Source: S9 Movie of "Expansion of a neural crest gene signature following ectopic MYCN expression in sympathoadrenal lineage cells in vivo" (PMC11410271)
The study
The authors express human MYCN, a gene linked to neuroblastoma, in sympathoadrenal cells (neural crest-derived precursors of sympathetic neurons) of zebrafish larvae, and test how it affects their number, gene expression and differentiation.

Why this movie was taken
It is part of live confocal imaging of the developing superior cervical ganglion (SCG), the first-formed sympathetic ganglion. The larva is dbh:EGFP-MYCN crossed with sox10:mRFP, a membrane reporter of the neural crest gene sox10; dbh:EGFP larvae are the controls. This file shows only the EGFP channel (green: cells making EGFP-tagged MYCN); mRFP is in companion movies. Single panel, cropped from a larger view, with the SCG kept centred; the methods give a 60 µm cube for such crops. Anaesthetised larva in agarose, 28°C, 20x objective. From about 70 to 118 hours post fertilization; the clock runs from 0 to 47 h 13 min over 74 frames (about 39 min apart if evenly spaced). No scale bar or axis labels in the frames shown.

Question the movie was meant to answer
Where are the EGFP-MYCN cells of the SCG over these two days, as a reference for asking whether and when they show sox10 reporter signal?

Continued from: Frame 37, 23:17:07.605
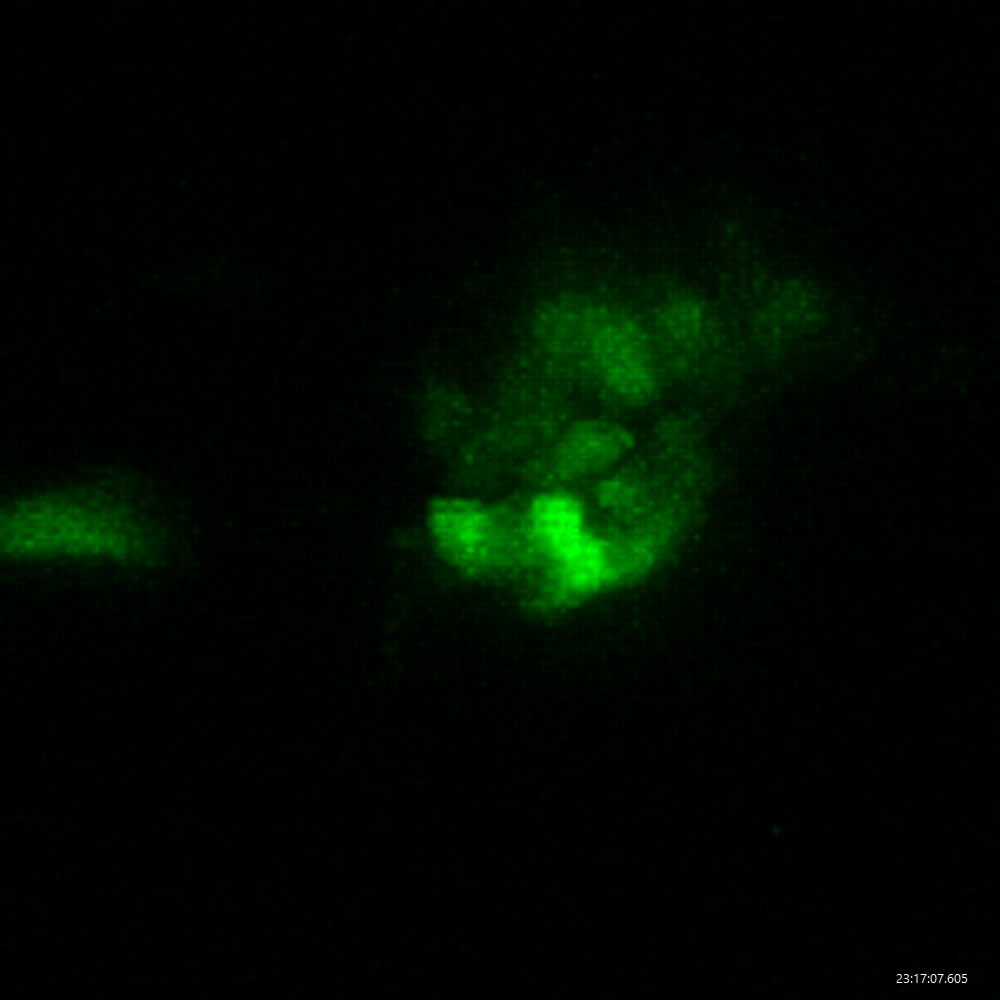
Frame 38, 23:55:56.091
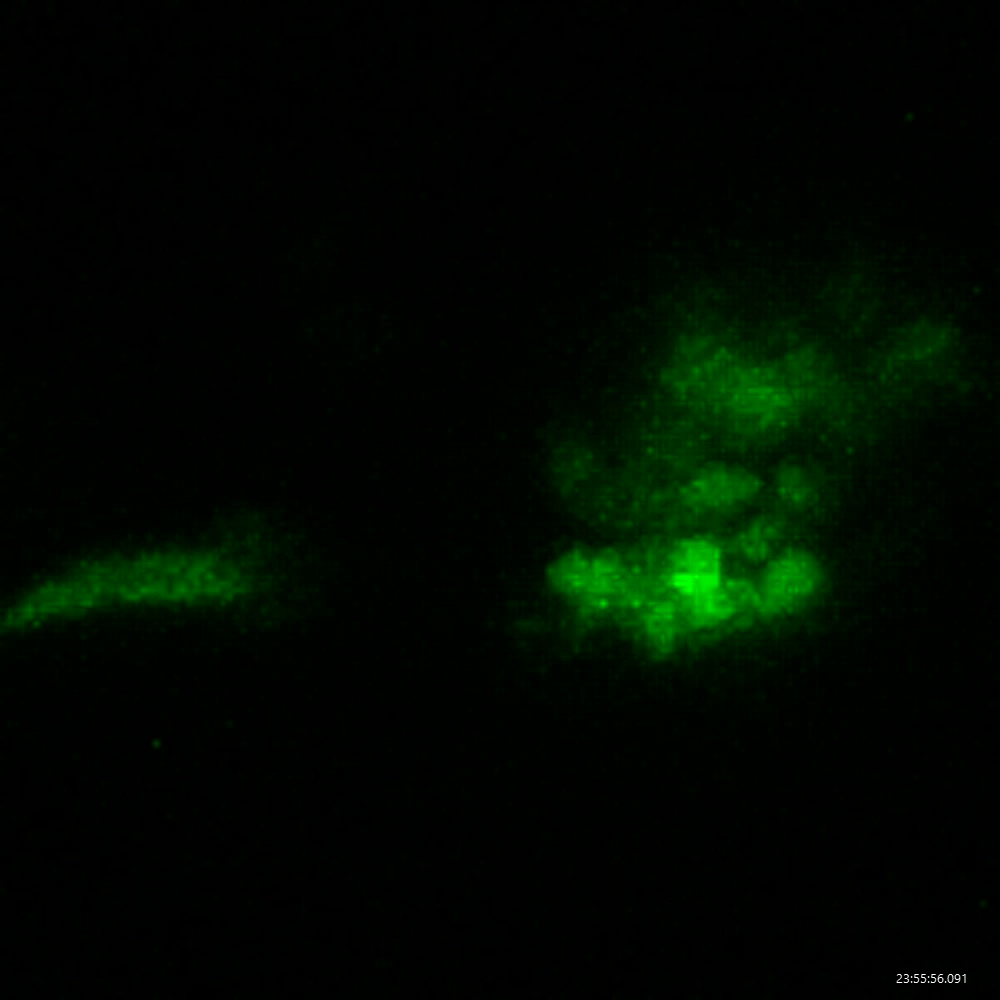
The curved band that cupped the small rounded body has condensed into a rounded cell at the edge of the ganglion's core, joined to the brightest cell only by a lower, dimmer bridge. The saturated bar has meanwhile shortened to the brightest cell, with weaker EGFP-MYCN signal below it. The once-outreaching cell may have shifted its body outward through the bridge. Alternatively, the dim neighbour that I allowed might form the band has rounded up or come into focus, so continuous signal did not prove that the band was one cell. Rounding can precede mitosis, but one frame without daughters cannot show that.

The brightest cell keeps its spacing from the side lobe, the small rounded body and the compact oval, so the core's framework holds while its edge remodels. Its underside now forms a short, blunt point, perhaps a protrusion. The side lobe is broader and more uneven, possibly spreading or overlapping cells.

The ribbon's near end lies slightly farther from the core. More of its far side is in view and tapers, so its apparent lengthening is not evidence of growth.

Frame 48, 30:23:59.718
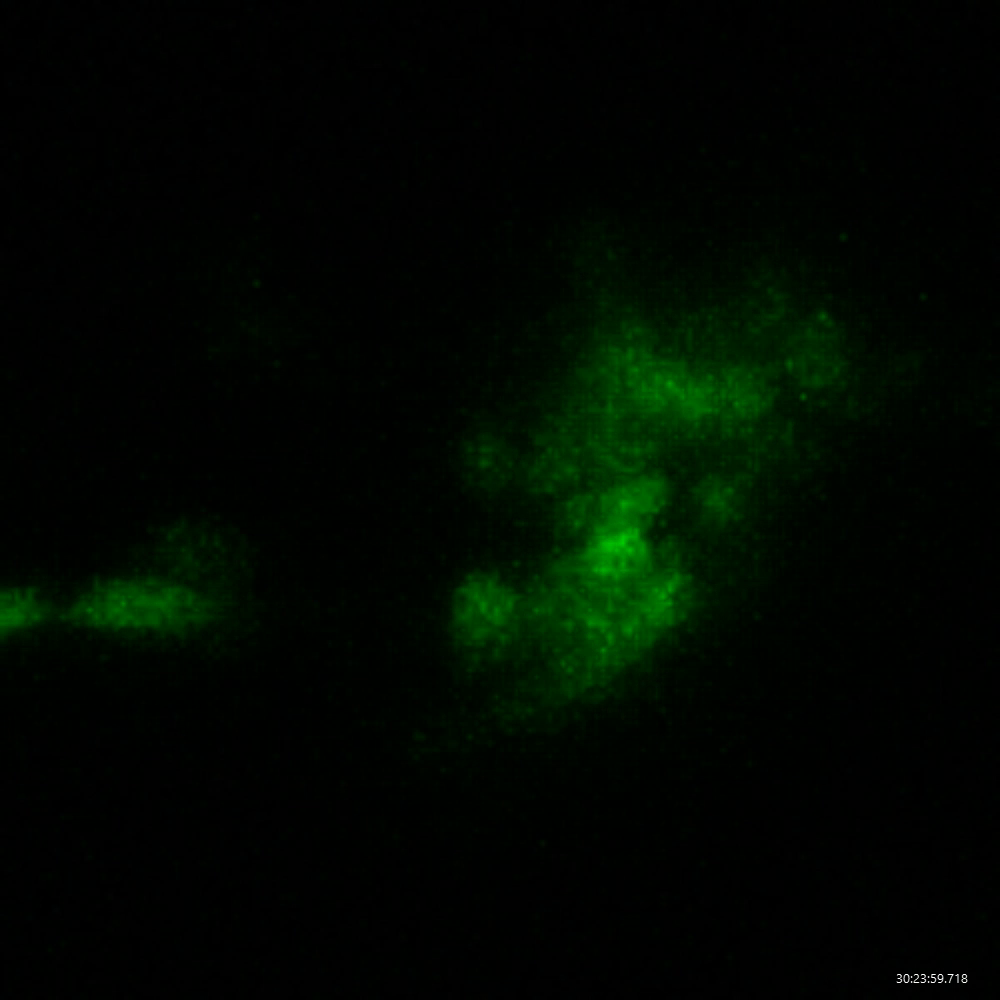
The ganglion's core is turning from a row into an oblique cluster as its strongest EGFP-MYCN cell moves toward the weaker cells. That cell rounds and rises out of the row by 25:13, then abuts the compact oval from about 27:10. The rounded edge cell meanwhile enlarges and draws in beneath it by 28:27, and stays round and bright until 29:45. By 30:24 a broad, dimmer wedge occupies this place, trailing diagonally away, probably because the edge cell has spread or overlaps a neighbour. Adhesion-guided crawling would fit this order. Rounding followed by such abrupt spreading is also what a division would look like, but two daughters cannot be told apart in the wedge, so mitosis stays unproven.

The side lobe compacts into a rounded body and ends nearly separated from the core, so the attachment I called stable has loosened. The ribbon pinches into two end-to-end bodies again from 27:10, favouring two sliding cells over a fresh division. A barely visible thread lies between ribbon and core at times, perhaps a fine process. The brightest cells lose about a third of their peak signal while the ganglion's total falls only slightly, which fits spreading or blur with mild bleaching better than a general loss of MYCN.

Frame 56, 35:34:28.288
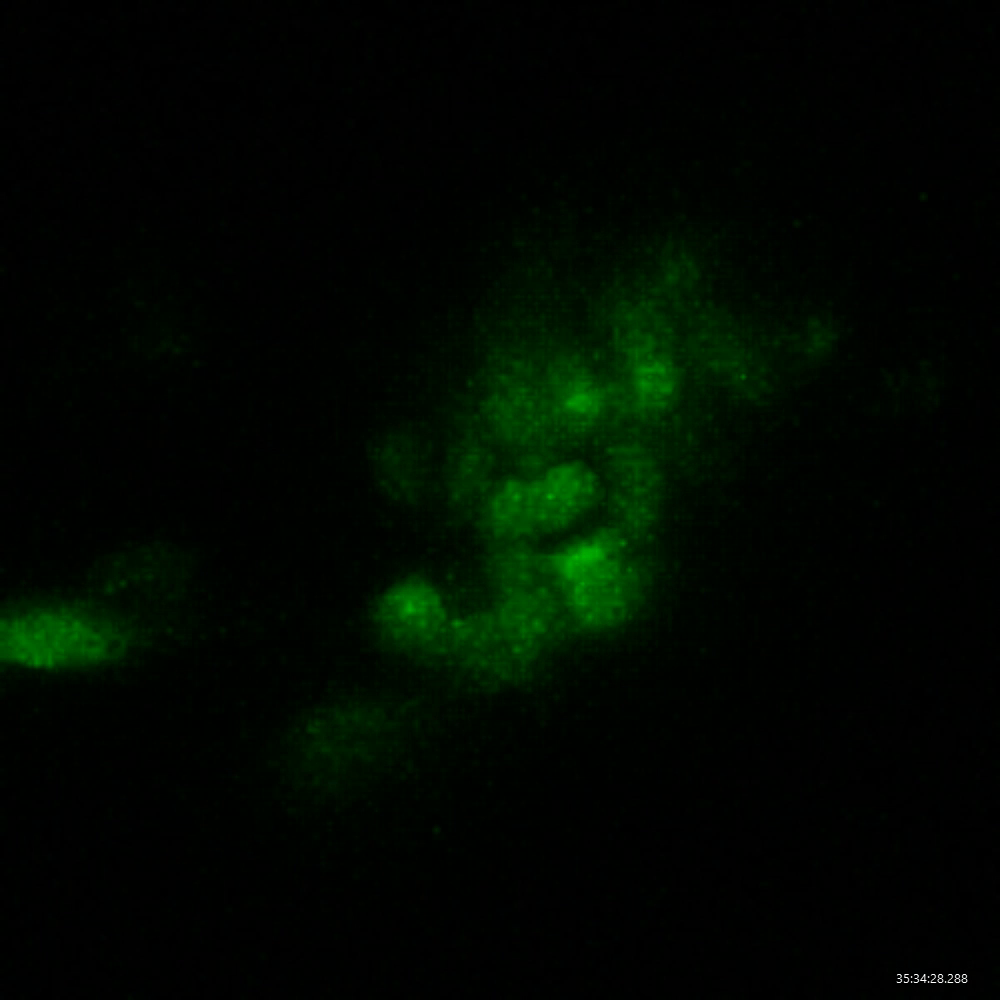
The ganglion's core is opening again as its strongest EGFP-MYCN cell breaks contact with the compact oval cell. It stays rounded against that neighbour until about 33:00, flattens and tilts by 33:38, then shifts about a cell's width to the flank, where it caps or merges with a rounded body. A dark cleft now marks the lost contact, so its move toward the weaker cells was reversible. Crawling from one neighbour to another would fit this; brightening of the flank body as the first cell leaves focus is possible. No daughters are seen.

The wedge's diagonal tail separates as a dim, elongated body that moves gradually outward and becomes plumper, so the wedge probably included a second cell rather than one spread edge cell. A migrating cell is plausible, but its identity and destination are unclear.

The small rounded cell stretches into a band beside the oval, and the side lobe regains a dim bridge to the core. The weaker cells resolve into several bodies, partly perhaps through focus.

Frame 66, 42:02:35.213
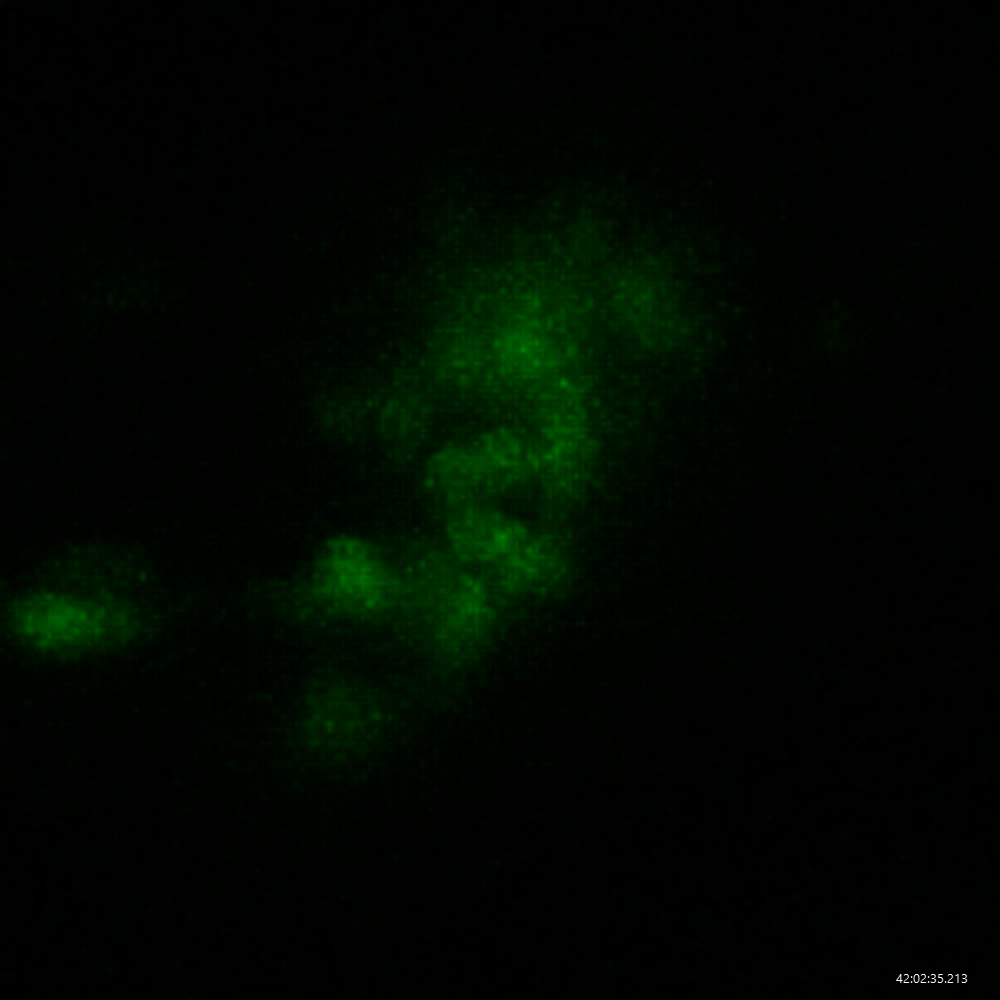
The ganglion's core is turning into a loop of linked cells as its formerly strongest EGFP-MYCN cell gives up its dominance. On the flank, that cell first stretches toward the bridge, then rounds up by 38:48. It becomes smaller and dimmer by 40:45, and by 42:02 only weak signal marks its place, with no fragments or daughters. It probably left focus or spread into the flank band; reduced tagged protein is possible, although other cells dim too. The oval, flank band and lower bodies now enclose a dark space, perhaps an EGFP-negative cell or a real gap.

The dim outlying cell has rounded and moved back beneath the side lobe, so its outward movement did not become sustained migration.

The ribbon is now a compact oval wholly in view, and its near end lies closer to the side lobe. A faint thread intermittently spans the space between them, and the side lobe keeps a weak taper toward the ribbon. Contact through fine processes is plausible, but neither a stable axon nor traction is shown.

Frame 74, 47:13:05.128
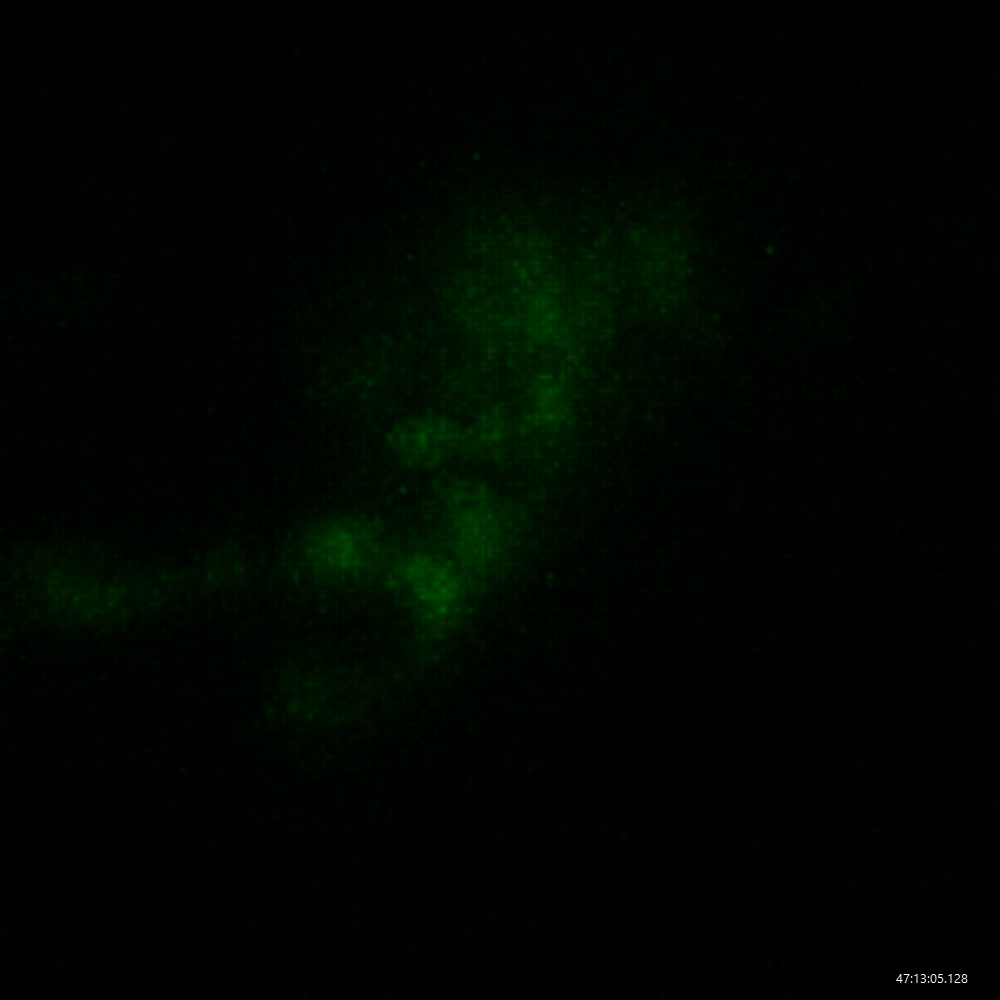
The ganglion's core is splitting into two linked groups, so the loop I described was short-lived. The flank band parts from the lower bodies by 42:41, and the enclosed dark space becomes a cleft that persists to the end, favouring a gap between cells over a stable EGFP-negative cell. The flank band then condenses into a rounded body by 44:37, while the oval beside it thins into a narrow strip. Below the cleft, the upper of the two lower bodies pivots from lying across the strand to lying along it. Loosened adhesion and continued shape change would explain this; no daughters are seen.

The side lobe stays close to the lower bodies. The compact ribbon cell becomes a faint, elongated band, with a small spot toward the side lobe from 46:34, perhaps a renewed process.

EGFP-MYCN dims across nearly all cells, and the ganglion's total falls by about half. In the wide-field companion this larva's hindbrain dbh cells lose only about a tenth over the same hours, so bleaching alone is an unlikely cause. Sympathetic cells farther along the trunk also fade, which fits growing depth or a focus shift in the trunk, although falling protein cannot be excluded. At about 118 hours, dbh-active cells still occupy the ganglion, but their sox10 status needs the companion channel.

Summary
Sympathetic precursors that have switched on dbh build the superior cervical ganglion by gathering outlying cells while they crawl and change shape. Here they also carry EGFP-MYCN, which in other systems promotes proliferation and can delay maturation. At clock 0:00 (about 70 hours post fertilization) they form a strand along the body axis, and by 7:06 they resolve into many packed lobes over about 63 µm. The core compacts by 9:03 as a dim cell approaches from beside it; that cell and the nearest flanking cells join the weaker group by 10:59, and a second dim cell reaches its edge by 15:31. By then one cell dominates the signal while a neighbour reaches outward on a thin neck. The neighbour pulls back by 16:49 and moves around the brightest cell by 23:17, and the strand has become an oblique cluster, about as deep as it is long (roughly 31 µm) at 21:20. Contacts then loosen, a loop forms by 42:02, and by 47:13 a cleft separates two linked groups. Fine processes repeatedly appear and vanish, none proven to be a stable axon. No division or death was resolved. Signal falls by about half after 42:02, more than bleaching alone explains.

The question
The movie largely answers where the EGFP-MYCN cells are. They form a strand along the body axis (0:00, 7:06), then a bright core with weaker cells gathered on its dorsal side (15:31, 23:17), and finally a dim, divided cluster (47:13), with a separate cell or pair toward the head. Overlap, focus changes and late dimming prevent reliable counts. This channel alone cannot show sox10 status. In the companion mRFP and overlap movies, signal overlap covers most of the strand at the start, persists in the core for about a day, shrinks and is almost gone at 47:13; in the one control larva it is sparse from the start and absent late. This is consistent with MYCN cells keeping sox10 reporter signal longer, but both channels dim, mRFP-positive nerve fibres run along the strand, and two larvae cannot establish an effect.

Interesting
First, cells join the ganglion from outside, moving about 13–16 µm closer in roughly two hours (7:06–9:03 and 10:59–12:56), and the strand reorganises across the body axis. The control ganglion also gathers from rows into a cluster, so MYCN is probably not the cause. In chick, sympathetic ganglia move dorsally as a loosely connected, dynamic cell group that needs contact with preganglionic axons (PMC4586040); here the mRFP companion shows a fibre descending onto the place where the weaker cells gather. I am fairly sure of the approach, less so of guidance. Cutting that fibre while imaging both channels could test it.

Second, EGFP appears in fine fibres (3:52–4:31, 10:20), although MYCN normally works in the nucleus. The 4:31 fibre lies along an mRFP-positive bundle, as an axon on a nerve might. Tagged protein may enter the cytoplasm, or free EGFP may be cleaved from it. I am fairly sure of the fibres, but not which molecule fills them. MYCN immunostaining with a nuclear marker, plus a blot for free EGFP, would help.

Third, signal became concentrated in one or a few cells (9:42–23:17). Unequal MYCN levels could give neighbours different fates, but control EGFP cells are just as unequal, so promoter activity, stacking or depth may suffice and my confidence is low. Unsaturated 3D imaging with a nuclear reference, followed by tracking of each cell's division and differentiation, could test this.

